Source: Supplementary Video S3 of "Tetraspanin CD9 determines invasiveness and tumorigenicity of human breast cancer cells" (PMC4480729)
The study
The authors grow human breast cancer cell lines together with human bone marrow-derived multipotent mesenchymal stromal cells (MSCs), film them live, and test what the membrane protein CD9 does in the adhesion, migration and invasiveness of the cancer cells. They also describe the plasma membrane protrusions that the cancer cells make.

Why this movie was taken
It is a live confocal view of whole cells in co-culture, with no knockdown or blocking antibody. MDA-MB-231 breast cancer cells express CD9 fused to GFP (green), which marks the plasma membrane and its protrusions. The MSCs were labelled with the membrane dye DiI (red) before being mixed with the cancer cells at 1:1 and left overnight. Single panel; each frame is a compressed confocal z-stack, taken every 30 min over 12 h at 37 °C. No clock is printed. Scale bar 50 µm.

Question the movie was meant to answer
How do the cancer cells and the MSCs behave towards each other over time, and what do the CD9-GFP-positive protrusions of the cancer cells do when the two cell types are close?

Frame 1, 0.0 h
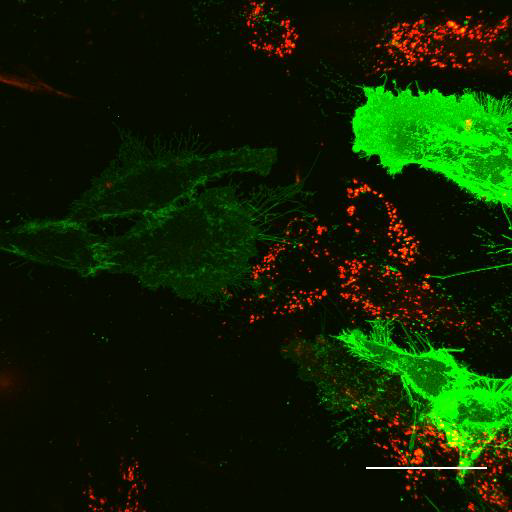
The co-culture pairs MDA-MB-231 breast cancer cells with bone marrow stromal cells, which in tumours can influence cancer cell adhesion and invasion. CD9 is a four-pass membrane protein known to gather integrins and other partners into adhesive membrane domains, so CD9-GFP traces the cancer cells' surface and its thinnest extensions. The MSCs have probably internalised much of their DiI overnight: it sits in granules packed around dark, nucleus-sized gaps, so their true edges are mostly unseen and they may reach much farther than the dye suggests.

The two populations are already close neighbours. Cancer cells carry very different amounts of CD9-GFP, from a dim, touching group to intensely labelled spread cells, and the fusion protein is enriched at cell-cell borders and in fringes of fine protrusions. The dim group sends long fibres over the nearest MSC, and a straight process more than 30 µm long, from a cell beyond the field, ends at MSC granules. These could be exploratory filopodia or retraction fibres left by a withdrawing edge; only movement will tell. CD9-positive specks away from the cell bodies are probably shed membrane or footprints of earlier migration. Overlap of the two labels does not prove contact or transfer, because the stack is projected.

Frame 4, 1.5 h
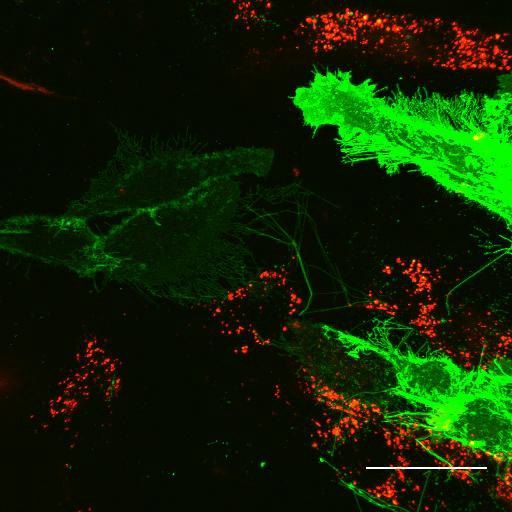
The MSCs are crawling, and the cancer cells' CD9-rich fibres appear to be towed by them. As the central MSC granules withdraw from the dim group, fibres from those almost stationary cells swing after them, lengthen, and by 1.5 h are gathered and sharply kinked. Lengthening without matching retreat of the cancer cells argues against simple retraction fibres; adhesion to the MSC surface is likelier, though contact is inferred. The straight process is weaker evidence: its far end follows MSC granules and it bends by 1.0 h, but its visible length grows little and the point where it enters the field also shifts by about 10 µm, so its unseen owner may be moving too.

The bright upper cancer cell makes a different kind of fibre. Its front advances steadily, about 25 µm in 1.5 h, while its flanks narrow, leaving rows of retraction fibres where cell body lay 30 min before, presumably still anchored to the substrate.

The lower-left MSC travels faster, near 30 µm/h, and a few CD9-positive specks stay with it, so some may be cancer cell membrane it has picked up rather than footprints on the substrate.

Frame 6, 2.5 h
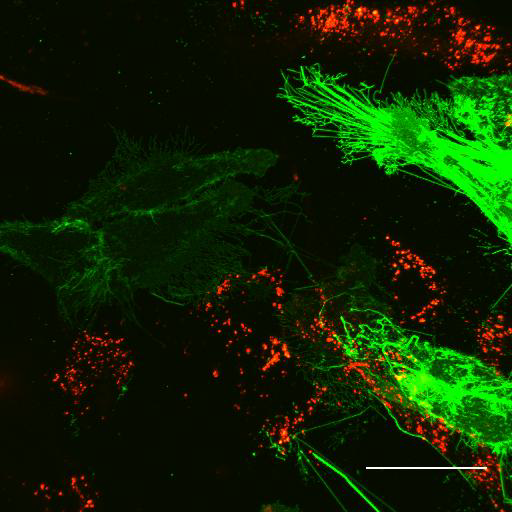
The upper bright cancer cell has abruptly reversed. Its front crept about 7 µm farther by 2.0 h, then withdrew roughly 40 µm within 30 min, leaving a fan of CD9-rich, partly branched retraction fibres whose tips still mark the old front. Adhesions probably held at those tips while the cell contracted. A separate, thin fibre on its flank lengthened and now reaches the upper MSC's granules, though contact is unproven.

Near the bottom, the towing idea gains its best support: a fibre junction and neighbouring MSC granules shifted together by roughly 30 µm after 2.0 h, and the fibres now run straight to that MSC, as if under tension. The lower bright cells instead carry looped, slack protrusions.

The dim group's kinked fibre straightened, but it now ends at a spreading, weakly CD9-positive cell, so my earlier assignment of its anchor to an MSC is uncertain. The group's lower cell also extended a fibrous fringe about 20 µm toward the lower-left MSC, which keeps its CD9-positive specks.

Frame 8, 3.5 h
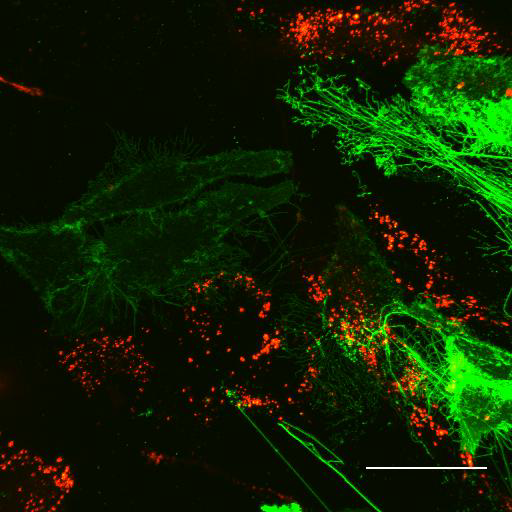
Both bright cancer cells are now pulling back, leaving CD9-rich membrane attached behind them. The upper one's body has left almost its whole former territory, yet fibre tips still mark the old front, so those adhesions outlasted the contraction. Its neighbour instead spread about 18 µm toward the upper MSC.

The lower cell's looped protrusions unwound as it withdrew, leaving arched fibres and, by 3.0 h, a cluster of CD9-positive specks among MSC granules. These are probably torn-off membrane stuck to or taken up by the MSC, though projection cannot exclude simple overlap.

Near the bottom, the thin fibre's end travelled nearly 30 µm with MSC granules and stayed straight, further supporting towing. Its side branch toward the spread cells vanished by 3.0 h, and the thicker fibre fell behind and folded, suggesting some attachments failed.

The weakly CD9-positive cell extended a pointed front about 18 µm, while the dim group's long fibre to it disappeared. The lower-left MSC's specks shifted roughly 12 µm, arguing against fixed footprints.

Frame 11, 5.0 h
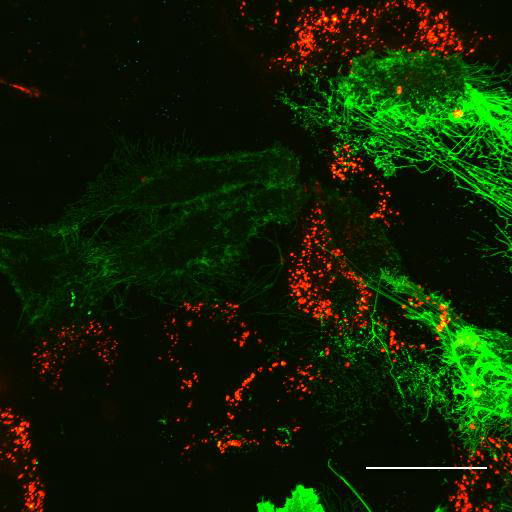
The MSCs keep moving away, and the fibres joining them to cancer cells either stretch or break. The lower bright cell's arched fibres were pulled straight by 4.0 h, and the thinnest then lengthened by about 14 µm as its end followed the central MSC's granules, as expected if adhesion transmits tension. The cell also pushed a protrusion about 16 µm the same way. Near the bottom, the towed thin fibre vanished by 4.0 h and the thicker one recoiled about 25 µm into a hook, then stayed still, so it probably snapped or detached; a curled CD9-positive fragment remains near the MSC.

The speck cluster I thought the MSC had captured stayed put as its granules left, so it is more likely substrate-bound footprint. A branched fibre beside it also stayed, while neighbouring fibres became beaded, probably fragmenting into further footprints.

The upper bright cell's neighbour advanced about 24 µm along the upper MSC, over the old retraction fibres, perhaps reusing that adhesive track.

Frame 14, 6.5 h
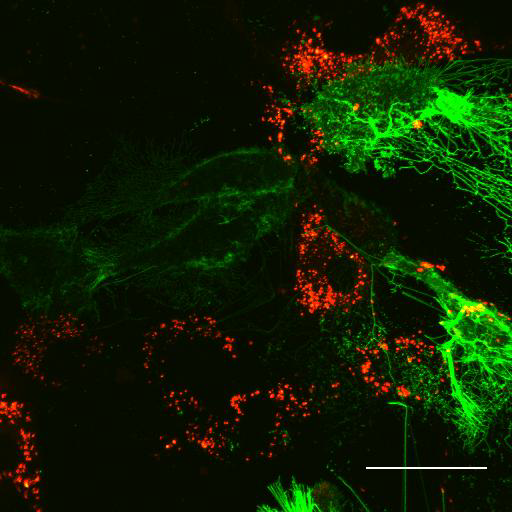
One MSC now crosses the lower bright cancer cell's territory, pulling another set of CD9-rich fibres behind it. Its granules, beside the cell at 5.0 h, travelled roughly 55 µm and by 6.5 h ring a nucleus-sized gap over the old footprints. From 5.5 h, straight fibres entered from below the field, their tips following the MSC's rear by about 30 µm in an hour. This repeats the towing pattern; several thinned to one main fibre with a sharply bent end, so some attachments probably failed or merged. Most CD9-positive specks and the branched fibre stayed put during the crossing, supporting substrate anchorage over uptake.

The lower bright cell meanwhile condensed into thick cords. Two of its fibres toward the central MSC now end short, probably broken, but a thinner one still reaches across that MSC's granules, so the link has weakened rather than parted.

A smaller MSC slipped about 30 µm between the dim group and the upper bright cell's neighbour, which advanced another 16 µm over old fibres. The bottom cancer cell's smooth lobe became a spiky brush, probably retraction fibres.

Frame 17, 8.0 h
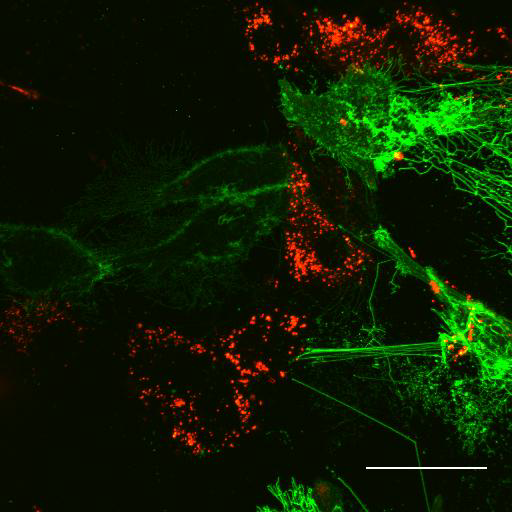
The crossing MSC has drawn the lower bright cancer cell's CD9-rich membrane out into a taut cable, the clearest towing yet. As the MSC moved about 50 µm away, short fibres pointed after it by 7.0 h, and the cell's thick downward cord gave way to a curved sideways one by 7.5 h. In the next 30 min the tips advanced about 35 µm with the MSC's rear granules, leaving a straight, parallel bundle nearly 60 µm long. Active outgrowth could contribute, but the straightness favours tension. CD9-positive specks remain where the cord lay, probably torn-off adhesions.

The bent fibre from below lengthened beyond its corner from about 7 to 57 µm, ending near the same MSC. Its corner barely moved after 7.0 h, so the bend is probably a pinned attachment, rather than the failed or merged attachments I suggested.

The smaller MSC withdrew about 40 µm upward, and the upper bright cell's neighbour pushed a pointed lobe into the vacated space.

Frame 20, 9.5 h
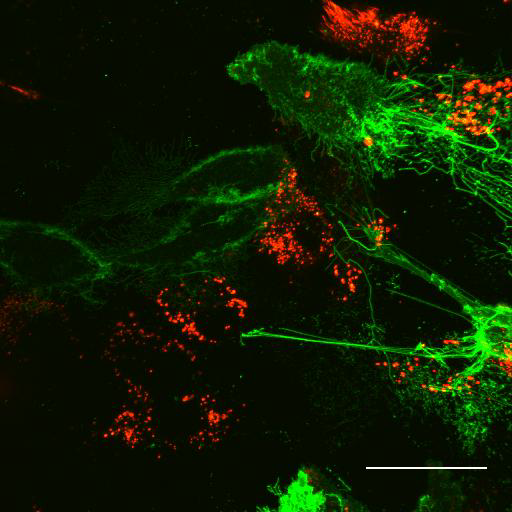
The crossing MSC keeps stretching the lower bright cancer cell's cable, but more slowly. The tips moved about 16 µm by 8.5 h and only 7 µm more by 9.5 h, broadly with the MSC's granules. The cell body drew back roughly 10 µm the other way by 9.5 h, so the cell adds to the lengthening. The parallel fibres have gathered into one or two strands, probably because the load is now concentrated on fewer attachments. The bent fibre from below vanished by 8.5 h, corner included, so my pinned attachment did not last.

Larger DiI granules have spread around the lower cancer cell, over its old footprints and beside its elongated process, suggesting another MSC is crawling over or under it. As they arrived, the process tip frayed into curved fibres, and the branched fibre's free top swung away while its base stayed fixed.

The upper bright cell's neighbour advanced about 23 µm into space the smaller MSC had vacated, and at 9.0 h fine strands ran from its margin to the lower cell's process tip, possibly linking the two cancer cells. The lacy CD9-rich membrane at its rear opened into fibre bundles, and new MSC granules now overlie that old adhesive track.

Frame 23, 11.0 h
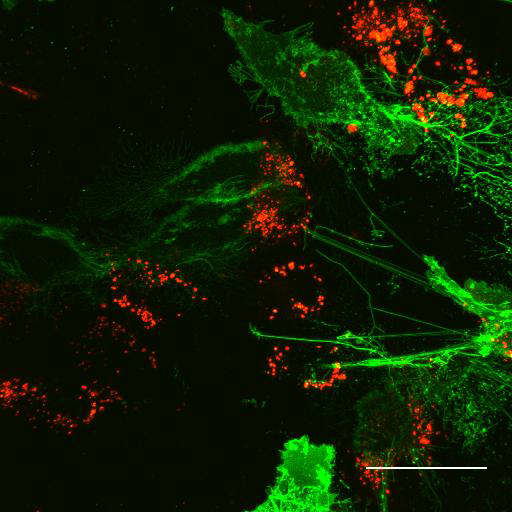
Another MSC has emerged from the lower bright cancer cell and drawn out a second CD9-rich bundle as the first tow fails. Large DiI granules gathered by 10.5 h at the tip of a new thick bundle. Over the next 30 min tip and granules moved about 18 µm together, straightening it to about 60 µm; this supports my guess that an MSC was crawling over or under the cell.

The old cable's end stayed almost still while the first MSC moved about 18 µm on. The cable bent and frayed near its base by 10.5 h, so it has probably lost its MSC attachment and now clings to the substrate.

The lower cell's upper process withdrew roughly 30 µm between 10.0 and 10.5 h, leaving straight, probably retraction, fibres. Some end at the edge of the central MSC, which is creeping onto the dim group, though contact is unproven.

The bottom cancer cell is now advancing: its spiky brush gave way to a smooth lobe that moved about 14 µm forward and roughly tripled in visible area.

The upper bright cell's neighbour turned and advanced about 24 µm, leaving short fibres at its former front; its older track is becoming beaded. A weakly CD9-positive cell entered from below alongside MSC granules.

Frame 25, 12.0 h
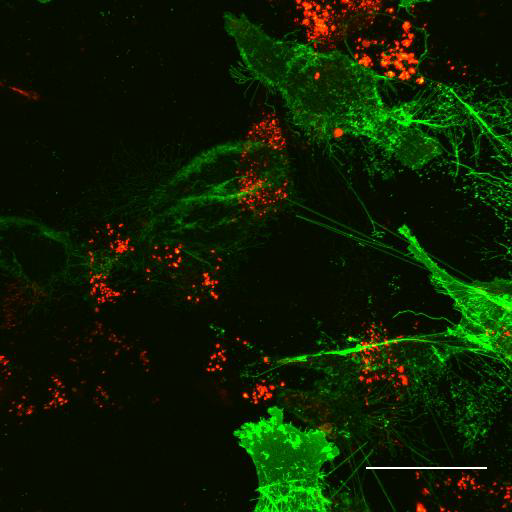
The second tow is still holding, while the old cable has failed. Between 11.0 and 12.0 h the second bundle's tip followed the MSC's granules about 25 µm; it frayed at 11.5 h, then became one taut cord. The old cable's end recoiled about 20 µm by 11.5 h and was gone by 12.0 h. CD9-positive specks near its former tip then shifted about 12 µm with MSC granules. So that tip may have torn off onto an MSC, contrary to the substrate attachment I suggested, though projection leaves this open.

The lower cell's straight fibres stretched about 15 µm as their ends kept near the edge of the central MSC, making attachment likelier. That MSC crawled farther over or under the dim group, so its granules now overlie those cells. The lower cell's upper process advanced about 15 µm beside the fibres, perhaps using them as a guide.

The bottom cancer cell kept spreading: its advancing front nearly doubled in width to about 43 µm, with CD9-rich, probably ruffling lobes. The weakly CD9-positive cell moved nearly 30 µm across that front, leaving radiating, probable retraction fibres.

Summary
The stromal cells (MSCs) act as moving anchors, while MDA-MB-231 cells leave CD9-rich membrane wherever adhesions outlast movement of the cell body. Some fibres are left by the cancer cell itself: the upper bright cell reversed between 2.0 and 2.5 h, leaving a retraction fan that its neighbour later crossed. Others lengthen as an MSC leaves, probably because their tips adhere to it. Such fibres followed MSCs at 1.5-3.5 h, and some broke or recoiled by 5.0 h. A crossing MSC then drew the lower bright cell's membrane into a cable nearly 60 µm long (7.0-8.0 h). The cable's extension slowed by 9.5 h; it had probably lost its MSC attachment by 11.0 h and was gone by 12.0 h. A second MSC drew out another bundle from about 10.5 h, which was still holding at the end. The dim group stayed almost in place while the central MSC crept onto it after about 9.5 h. The bottom cell shrank to a spiky brush (6.5-8.0 h), then advanced and spread from about 9.0 h to the end.

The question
The movie answers this partly. MSCs and cancer cells repeatedly approached, apparently crossed over or under one another, and often separated; no pair was seen to move together throughout. When an MSC left, nearby CD9-GFP-positive protrusions often followed it, straightened, lengthened, and then recoiled, frayed or disappeared. The best evidence is at 2.0-3.5, 5.5-9.5 and 10.5-12.0 h. This fits adhesion and pulling, although active outgrowth could contribute; the two need not be alternatives, because pulling on adherent filopodial tips sustains filopodial growth in other cells (PMC6689027). Other protrusions stayed fixed as retraction fibres (2.5-3.5 h). Contact remains inferred, because DiI granules do not outline the MSCs and the stacks are projected. Without CD9 perturbation, the movie cannot show that CD9 is required.

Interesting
1. DiI-positive spots travel with the upper bright cell's neighbour from 3.5 to 12.0 h, and one such spot already rode with the upper bright cell at 0.0 h, so at least some dye was acquired before filming. Joint movement is convincing, but uptake of MSC membrane is not shown: DiI is known to pass from labelled to unlabelled cells (PMC10353338). Test: z-sections, a genetically encoded MSC membrane marker and a lysosome marker.

2. Old CD9-rich fibres become beaded (5.0, 11.0, 12.0 h), and some specks persist after an MSC crosses them. They could be substrate-bound remnants or resemble migrasomes, organelles of retraction fibres whose formation depends on tetraspanins in other cells (PMC10120322). I am confident of the beading, not the identity. Test: electron microscopy, migrasome markers, and following cells that meet these tracks.

3. The lower bright cell's body drew back only about 10-15 µm while its cable was drawn out and lost, moving away from the MSC rather than being dragged along. Its substrate adhesion and own contraction may therefore exceed the strength of its MSC attachments. I am fairly sure about the movement, but the force balance is a guess. Test: cut cables by laser and measure recoil, with traction force microscopy.

